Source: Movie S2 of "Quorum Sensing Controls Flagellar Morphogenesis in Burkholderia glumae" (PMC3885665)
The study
The authors ask whether temperature and quorum sensing (cell-to-cell signalling by C8-HSL) influence the flagella and movement of this flagellated rice pathogen. They compare the wild-type strain BGR1 with quorum-sensing mutants at 28°C and 37°C, sampling cells from different parts of the swimming ring on soft agar plates.

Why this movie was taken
It is one of a set recording the movement of individual cells by strain, temperature and sampling region. Here the cells are wild-type BGR1, with quorum sensing intact and no added signal, grown for 20 h at 28°C on a 0.3% soft agar LB plate and taken from the I (inside, centre) region of the ring. Single-panel phase-contrast view, 40× objective, CCD camera; no fluorescent marker. The paper says cells were observed in LB broth and that clips ran 30 s in total, but the real time covered by this file and its frame interval are not certain. No clock or scale bar is shown.

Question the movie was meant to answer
How do individual wild-type cells from the centre of the swimming ring at 28°C move, if at all?

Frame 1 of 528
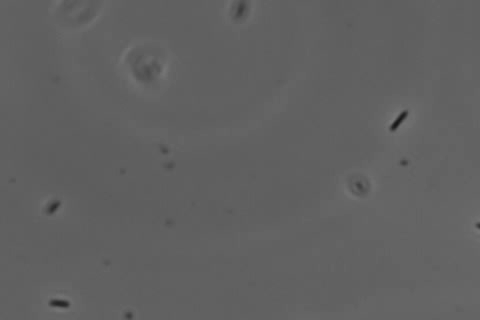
These are single Burkholderia glumae cells, rod-shaped bacteria that swim by turning helical flagella at the cell pole. Each flagellum is a protein filament joined by a flexible hook to a rotary motor in the envelope, and in bacteria generally ion flow through the stators drives that motor. In earlier work on this species, the cells made C8-HSL with TofI and sensed it with TofR, and this circuit acted through QsmR to switch on the flagellar master genes flhDC. BGR1 has the whole circuit, so cells from the crowded centre of the ring have probably been exposed to plenty of their own signal. Those cells are also the ones left behind by the advancing edge, probably in depleted medium, so having the genes for flagella need not mean that they swim now.

In this frame the cells are sparse, separate rods, free of clumps that would hinder swimming. Some lie sharp in the focal plane, while others are blurred or ringed because they sit at other depths, so the population is spread through the liquid. The flagella are too thin to see here, and one frame cannot show movement. Sustained, directed paths would indicate working motors; jitter in place or a shared drift would not.

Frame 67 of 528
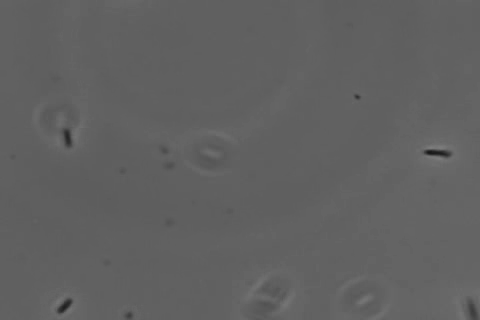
Most of these inside-region cells are swimming, so their flagellar motors are probably assembled and powered despite the doubt I raised about the depleted centre. Nearly every free rod from the first frame has gone, replaced by others at new positions, angles and depths. One short rod on the left can be followed for about 50 frames over more than a dozen body lengths on a nearly straight path, its body swinging widely about that path. A small free particle creeps slowly in roughly the same direction, so some flow exists, but the rod moves about three and a half times faster. It is still only about half as fast as most of its neighbours. In Pseudomonas putida, cells with flagella wrapped around the body also swim at about half speed (PMC5711944); whether that happens here is a guess.

One cell at the lower left stays put while its body turns counterclockwise through about four and a half full turns, one turn in roughly 14 frames, with brief slow spells. Its centre traces a small loop in the same sense. Turning one way for so long calls for a motor, since passive pivoting would backtrack. The cell is probably tethered to the glass off-centre, by a flagellum or near one pole.

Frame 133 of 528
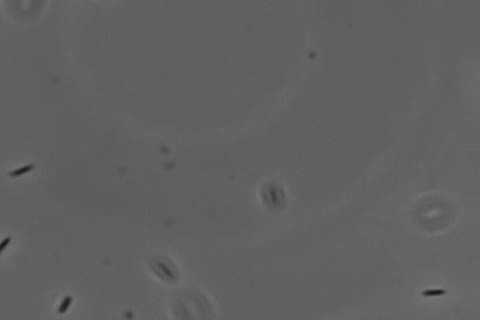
Wild-type cells keep swimming, and the case against passive flow is now stronger. One rod that begins below and to the right of the free particle can be followed from frame 100 to 122. It covers about seven body lengths almost straight along its own axis, as expected when a rotating flagellum pushes the rod. A longer rod over to the left runs the opposite way over much of the same time, bending to its right. The free particle nearly stalls over frames 111 to 133, so flow cannot explain these runs. Without a known frame interval I cannot give a speed.

Flagellar motors are therefore probably still powered in much of the inside population, though flagella themselves remain unseen. The anchored cell at the lower left turns about three more times counterclockwise, then slows and hesitates from about frame 100. It stops near frame 116 and afterwards holds one angle within about 10°. A freely pivoting body would keep wandering, so the body is probably pinned by a second contact with the glass, or the motor has stalled against a stiff tether.

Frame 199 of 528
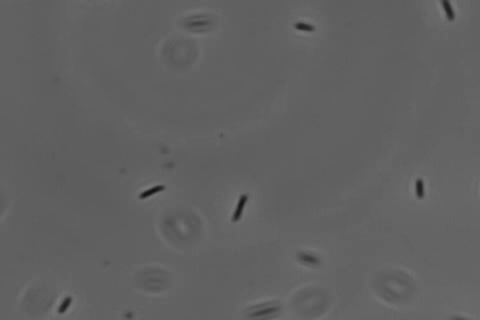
Wild-type cells are still swimming, in different directions. One long rod at lower right at frame 133 runs about five body lengths toward the left by frame 144. Another covers about four the opposite way between frames 188 and 199, its length and tilt little changed. Each moves close to its long axis, as expected of thrust from a rotating flagellum. Two free particles shift by less than a body length over comparable gaps, so drift cannot explain either run.

One swimmer at right reorients abruptly. It arrives leftward from out of focus, slows almost to a halt around frames 193 to 196, swings its body through about 70° and leaves roughly at a right angle, to its left. Body and path turn the same way, so this is a sharp turn with a pause rather than a reversal. Contact with the glass as it reached the focal layer, or a brief change in its motor, could cause it.

More cells occupy the field now, including many out of focus. Swimmers arriving from neighbouring fluid and other depths explain this better than division.

The attached cell at lower left stays stopped throughout, its angle steady even when swimmers pass close beside it.

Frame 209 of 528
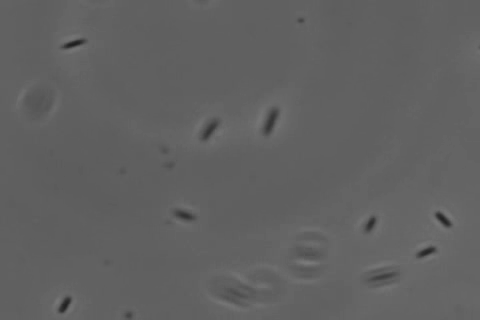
Closely spaced frames now let me follow individual wild-type cells with little ambiguity, and nearly all swim at once: in ten frames, rods travel about two to six body lengths along their axes. Two rods in the middle advance toward the top, one fairly straight and one curving as its body turns, while a shorter rod crosses leftward and a deeper one runs rightward. A free particle near the top merely jitters, so these paths need active propulsion. Several swimmers pass into or out of focus, changing depth.

Some paths bend left and others right, and I see no reversal. The cell at right that turned sharply before frame 199 picks up speed again, still bending left. In other bacteria, counter-rotation of body and flagellum near glass curves paths; that, or Brownian turning, may act here. Differences in speed could reflect motor output or wall drag.

The attached cell stays put with only a brief wobble.

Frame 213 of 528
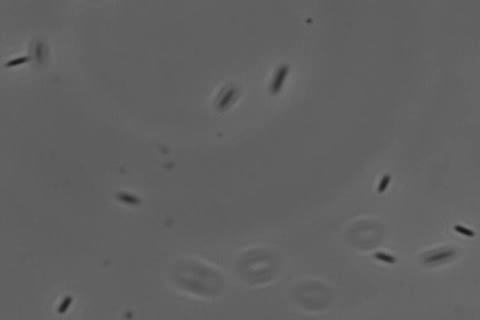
Wild-type cells keep swimming past one another without stopping. At lower right, a long, slightly defocused rod runs rightward while a shorter, sharper rod runs leftward. Their images overlap, then separate, and the long rod holds its course, so they are probably passing at different depths. The shorter rod swings through roughly 40° along its path, and goes on turning after the overlap, which favours a gradual curve over a collision or a tumble.

That rod bends to its right while another sharp rod nearby bends to its left. Wall-induced circling beside a single surface would turn both the same way if both were pushed from behind, so some may be pulled by a leading flagellum, as other polarly flagellated bacteria can be, or Brownian turning contributes.

At upper left a blurred cell sharpens as it moves, nearing the focal plane. All swimmers take longer steps in the first and last intervals, reflecting uneven frame timing rather than motor bursts. The attached cell stays still.

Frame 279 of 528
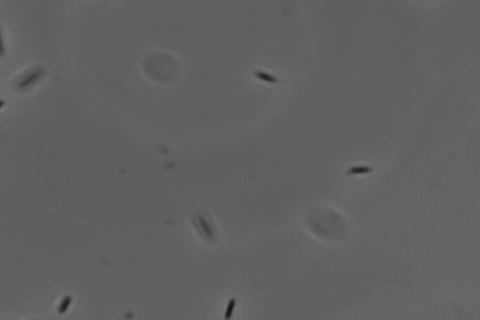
Some wild-type cells are probably being held near the glass by their own propulsion. One short rod at lower right can be followed without a break as it sweeps nearly one and a half turns around a loop seven to eight body lengths wide, always bending to its right, at nearly constant speed. It stays about as sharp as the attached cell, which suggests that it swims close to the same surface. In other bacteria, the body and flagellum counter-rotate, and drag from the wall turns this into steady circling; Brownian turning would not keep one direction so consistently. Pseudomonas putida cells pushed from behind bend right beside a cover slip, whereas pulled cells bend left (PMC5711944), so this cell is probably pushed, if its flagellar helix has the same handedness.

A longer, defocused rod probably crosses leftward on an almost straight path while blurring and partly resharpening, as expected of a swimmer farther from the glass. The free particle shifts only about one body length. Fewer cells are in view now, probably because swimmers left. The attached cell remains still, even as a long rod passes close beside it around frames 274 to 277.

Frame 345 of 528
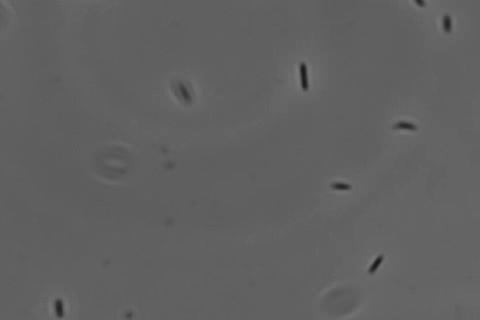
The attached wild-type cell at lower left is turning again, so its stillness was a pause, not permanent locking. From about frame 280 its long axis advances counterclockwise in small steps, by a bit more than half a turn overall, at only about an eighth of the rate at which it turned at the start. Drift in one sense favours a flagellar motor turning the body over random pivoting, which should go back and forth. A long rod had swum close past it a few frames before it moved, which might have freed it, but earlier close passes did not, so this could be coincidence. In Salmonella, stalled motors bind new torque-generating stators slowly (PMC8163892), so a weak restart after a long stall is plausible here.

Free cells keep swimming. A long rod on the right runs almost straight toward the bottom from frame 312 to 334, about three body lengths every 11 frames. Around frame 323 it crosses a rod heading toward the top, and both hold course, so they are probably at different depths. The first then blurs as it leaves the focal plane; the second later sharpens, bending slightly. These crossings again show no sticking or visible reversal.

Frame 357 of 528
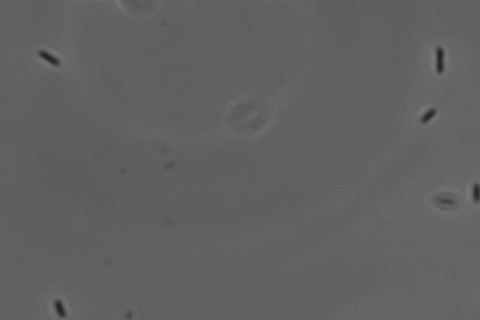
Most sharply focused wild-type cells that curve here bend to their own right, strengthening the case that they swim close to one glass surface with flagella still turning. The rod at the right swings through about 75°, and the short rod descending from the top turns roughly 50°. The longer rod behind it straightens from a tilted to a vertical course, turning less and covering less distance. Smooth turning over several body lengths, with no stop or reversal, fits wall-induced circling better than tumbling. Not every cell curves this way: the long rod leaving at the top swims almost straight, and a strongly defocused cell bends left. The latter could be circling near the opposite surface, which would look reversed from this side, but that is a guess.

Another rod runs almost straight rightward, then blurs as it leaves the focal plane. Free particles barely move, ruling out drift. The attached cell advances only about 15° counterclockwise, slower than before but still in the same sense.

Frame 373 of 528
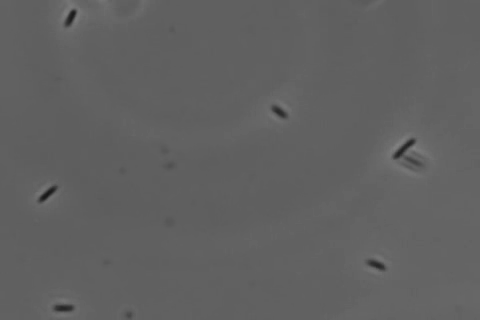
All four sharply focused wild-type swimmers that stay in view bend to their own right, as expected if they circle beside the same glass surface. The rods at the left and far right turn through roughly 110°, the short rod about 75°. Each covers some seven to nine body lengths with no stop or reversal. The long rod turns about 45° over three or four body lengths; its lower speed could reflect greater drag or weaker motor output. A strongly defocused cell instead runs almost straight, as expected away from the wall, which weakens my guess about circling at the opposite surface.

The defocused rod leaving on the right is followed within a few frames by one heading back from near the same place, and a blurred outline stays at the edge in between. This could be a reversal, but the returning rod looks longer, so it may be a different cell. It then overlaps the long rod, probably at another depth.

The attached cell turns about 70° counterclockwise in consistent steps. That favours motor-driven turning over random pivoting, but its slowness suggests weak drive or contact with the glass restraining it.

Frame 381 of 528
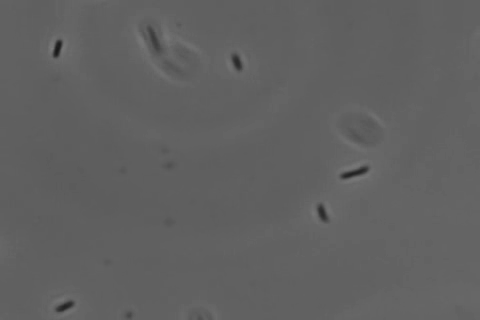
Wild-type cells still circle mostly to their own right, as expected of swimmers held beside one glass surface, though the rule has an exception. The two short rods turn roughly 30° and 45° over three to four body lengths, and the long rod about 25° over two. The sharp rod near the upper left instead bends slightly left and moves more slowly, so pulling by a leading flagellum or Brownian turning remains possible. The rod at the left leaves almost straight.

The defocused cell that overlapped the long rod continues onward and blurs further, confirming passage at another depth; the long rod does not stop.

Two out-of-focus cells enter together from the top and overlap in a V. One is becoming sharper and swings its long axis from side to side between frames, while the other stays broad and faint and keeps its angle. Their different focus suggests two swimmers at different depths rather than one bent cell or a dividing pair.

The attached cell turns about 25° further counterclockwise, again consistent with restrained motor-driven turning.

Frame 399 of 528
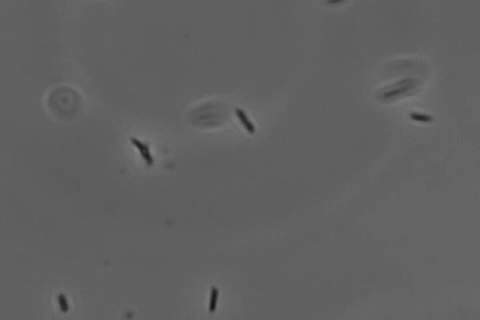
Sharply focused wild-type cells keep circling to their own right, as expected of motor-driven swimming beside one glass surface. The long rod turns roughly 75° and the short rod about 115°; they cross near frames 385 to 388, yet neither stops or sticks.

The two cells of the V part. One stays defocused and crosses rightward past another blurred cell. The other sharpens and heads toward the bottom as a visibly curved rod, its long axis swinging by tens of degrees within one to three frames and its bend flipping from side to side. That is probably the curved body rolling against its turning flagellum, as torque balance requires; the frames may still be too slow to give the rolling rate. Around frame 398 a separate short rod swimming toward the top overlaps it.

At upper left, a slower rod leaves the focal plane: over about five frames its dark core shortens from a rod to a dot while rings widen around it, as expected if it tips end-on. The attached cell turns another 80° or so counterclockwise in uneven steps, strengthening the case for restrained motor-driven turning.

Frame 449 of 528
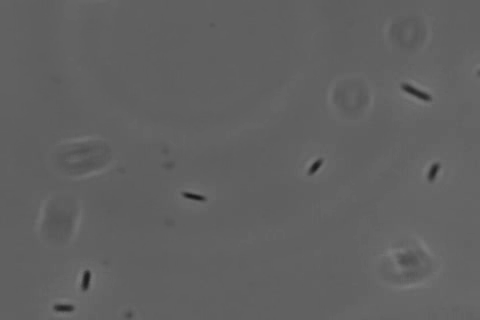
One short wild-type rod gives the clearest evidence yet of swimming held beside glass. It is the same cell that has circled since frame 338, and in this stretch it closes a loop six to seven body lengths wide and goes on into about a quarter of a second lap, always bending to its right, with steady speed and sharp focus. It has now made more than two full turns. That calls for lasting thrust plus wall drag; Brownian turning would wander.

The long rod that had been circling leaves at the top. A second long rod, coming in from the right, instead swims about nine body lengths almost straight leftward, sharpening and then blurring again. It probably crosses the focal layer without being captured by the wall. The short rod that overlapped the curved one separates from it by frame 401 and swims on, so the two merely crossed. The curved rod keeps swinging its axis from side to side, bends left and blurs as it leaves the focal layer.

The attached cell turns roughly 250° counterclockwise without backtracking, further favouring restrained but powered motor turning over random pivoting.

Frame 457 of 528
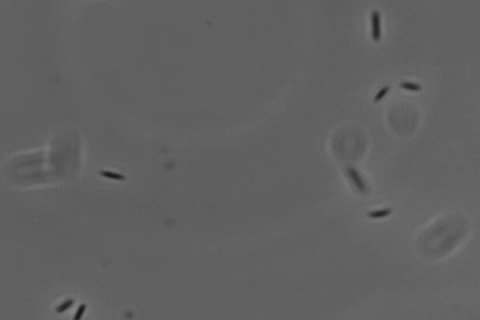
Three sharply focused wild-type rods on the right bend to their own right together, so wall-guided circling still describes the cells nearest the glass. The long rod turns roughly 50° over about two and a half body lengths, the short rod below it about 50° over three, and one entering from the edge about 20°. Two other sharp rods instead swim almost straight for about four to six body lengths, perhaps just farther from the wall.

A blurred pair at lower right separates, and one member, a long rod, sharpens as it swims up toward the focal plane. Two round, ringed cells travel toward the bottom for several cell lengths, so they are swimmers too, probably short rods far out of focus.

Beside the attached cell, a passing rod slows and swerves slightly before curving back. Contact or disturbed flow could explain this, though I see no sticking. The attached cell itself turns about 35° further counterclockwise.

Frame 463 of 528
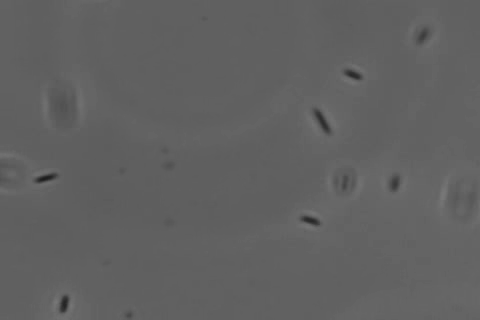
The swimming population exchanges cells between the fluid and the focal plane, and the round, ringed images prove to be ordinary short rods. One of the two ringed cells on the right travels toward the bottom and resolves into a short rod lying along its path; the other contracts and shows a rod-like core. Two sharp short rods above them cross and separate on nearly unchanged courses, and the one heading upward then blurs as it leaves focus.

The sharp long rod that was bending right leaves at the top within about four frames. The long rod now in view is a different cell, the member of the blurred pair that was rising toward focus; it sharpens and runs almost straight, as expected of a swimmer just arriving from deeper fluid.

Wall guidance remains mixed. The lower short rod bends to its own right, but the left rod bends by a similar amount, some 20° to 30°, to its left.

The rod beside the attached cell leaves without sticking. The attached cell turns roughly 40° further counterclockwise, again favouring restrained motor-driven turning.

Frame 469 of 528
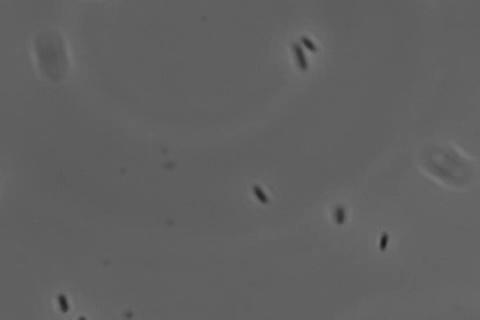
Wild-type cells in the focal layer again bend to their own right, as expected of powered flagella beside one glass surface. Over about two and a half body lengths the lower short rod turns roughly 35° and the upper one about 15°. The long rod turns slightly the same way while blurring a little, and the rod leaving on the left also bends slightly right.

Two strongly defocused cells bend left instead: the right-hand one by about 45°, the left-hand one only slightly. That revives my guess, weakened around frame 373, that such cells may circle near the opposite surface, whose curvature looks reversed from this side. Their depth is unmeasured, so Brownian turning or a different swimming mode remains possible.

The second ringed cell loses its rings and resolves into a short rod moving along its own axis, confirming that both ringed cells were swimmers approaching focus. The attached cell turns another 35° or so counterclockwise in place, consistent with restrained motor-driven turning.

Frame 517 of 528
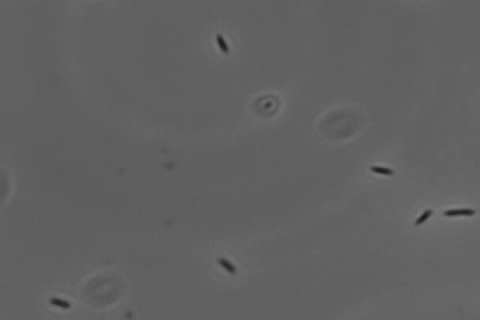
The attached wild-type cell at lower left is gaining speed, more evidence of a working flagellar motor. It turns counterclockwise through slightly more than a full revolution, more than twice as fast per frame as when it restarted, though still far slower than at the start. Its midpoint traces a small loop in the same sense, as expected of a body pivoting about an off-centre anchor. In Salmonella, rotation itself promotes binding of further stators (PMC8163892), which could explain such gradual acceleration; weakening contact with the glass is another possibility.

Free swimmers again show wall guidance. The short rod in the middle is the same cell that has circled since frame 338; it makes almost one more turn to its own right, on an open loop about eight body lengths wide, bringing its total to more than three and a half. Another bends right more than 100° along a wider, faster arc. A third enters sharp at the upper left, soon becomes ringed, then sharpens again as it speeds rightward almost straight, as expected with less wall drag.

A short rod from the top passes close to the wide-arc cell without sticking, looks shorter, then becomes concentric rings around a small core, so it is probably tilting end-on as it leaves focus.

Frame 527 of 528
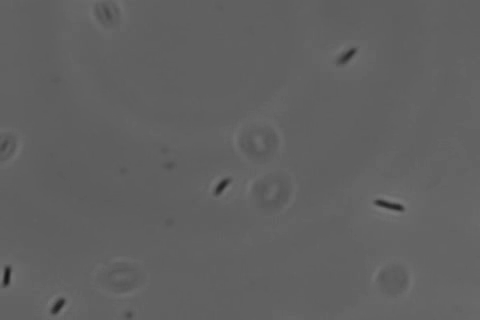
Wild-type cells are still swimming as the clip ends. Those in the focal layer again mostly bend to their own right: the middle short rod turns nearly 90° over about five body lengths, while the long rod and the short rod leaving on the right each turn about 20°. Another rod crosses the upper right almost straight, and the free particles stay put.

At lower right, a sharp short rod leaves the focal layer, blurring first into rings and then into a featureless disc. Its path bends left, as does that of the defocused cell near the centre, so right-handed turning is not general away from this layer.

The concentric-ring cell supports my tilting interpretation: its rings first widen with little sideways travel, then it moves faster sideways as they stop growing. The attached cell turns about 70° further counterclockwise.

Many centre cells therefore swim actively at 28°C. Whether quorum sensing is responsible requires the mutant movies.

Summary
Wild-type *Burkholderia glumae* swims by turning helical flagella, whose motors in bacteria generally run on ion flow. Sparse, separate rods advance along their own axes in different directions throughout, while free particles creep or barely move. That requires propulsion, although the flagella are not visible here.

Swimmers enter and leave the focal plane throughout, so cells exchange between glass and fluid. Sharply focused paths that curve bend right about three times as often as left. One short rod circles to its right for nearly two turns between frames 205 and 300. Another can be followed from frame 338 to the end through almost four turns, at steady speed. Drag from the wall on a counter-rotating body and flagellum probably causes this. Other cells swim straight or bend left.

One attached cell turns counterclockwise more than seven times by about frame 116, stops, holds one angle until about frame 280, then turns the same way again, slowly at first and faster later. A motor probably drives it throughout, with its attachment or stators limiting the speed.

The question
Individual wild-type cells from the ring's centre at 28°C do move: most free cells swim actively in smooth runs of several body lengths, straight or gently curved. A minority go at about half the usual speed. I saw one abrupt reorientation: a cell nearly halts around frames 193 to 196 and leaves roughly at a right angle. A possible reversal at the edge of the field near frame 362 could be two cells. The movie clearly answers whether they move. It answers how only partly: speed cannot be given without a scale bar and frame interval, and flagellar number and arrangement are unseen. It cannot show what quorum sensing or temperature contributes; that needs the companion movies.

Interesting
Sharply focused cells mostly circle to their right, while strongly defocused cells mostly swim straight, with no clear bias. In *Pseudomonas putida*, cells pushed from behind bend right beside a cover slip and pulled cells bend left (PMC5711944), so most cells here are probably pushed. I am confident of the bias, less so of its cause, since the flagellar helix of this species is not seen. Labelled flagella, with three-dimensional tracking in a chamber of known depth, would test it.

The attached cell turns at about 25° per frame, stalls for over 160 frames, then restarts at about 3° and reaches about 8°. In *Salmonella*, stators bind slowly to a stalled motor and faster once it turns (PMC8163892), which would fit a slow restart and later acceleration; release from a second contact with the glass would too. I am confident that the turning is powered, but unsure why it paused. High-speed recording of tethered cells with fluorescent stators, with and without an uncoupler that collapses the proton gradient, would test this.

Swimming is mostly smooth, with only one clear abrupt turn. Cells may rarely reorient in fresh broth, or may do so out of focus. My confidence is low. Long, fast tracking in broth, soft agar and attractant gradients, alongside a *cheY* mutant, would tell.

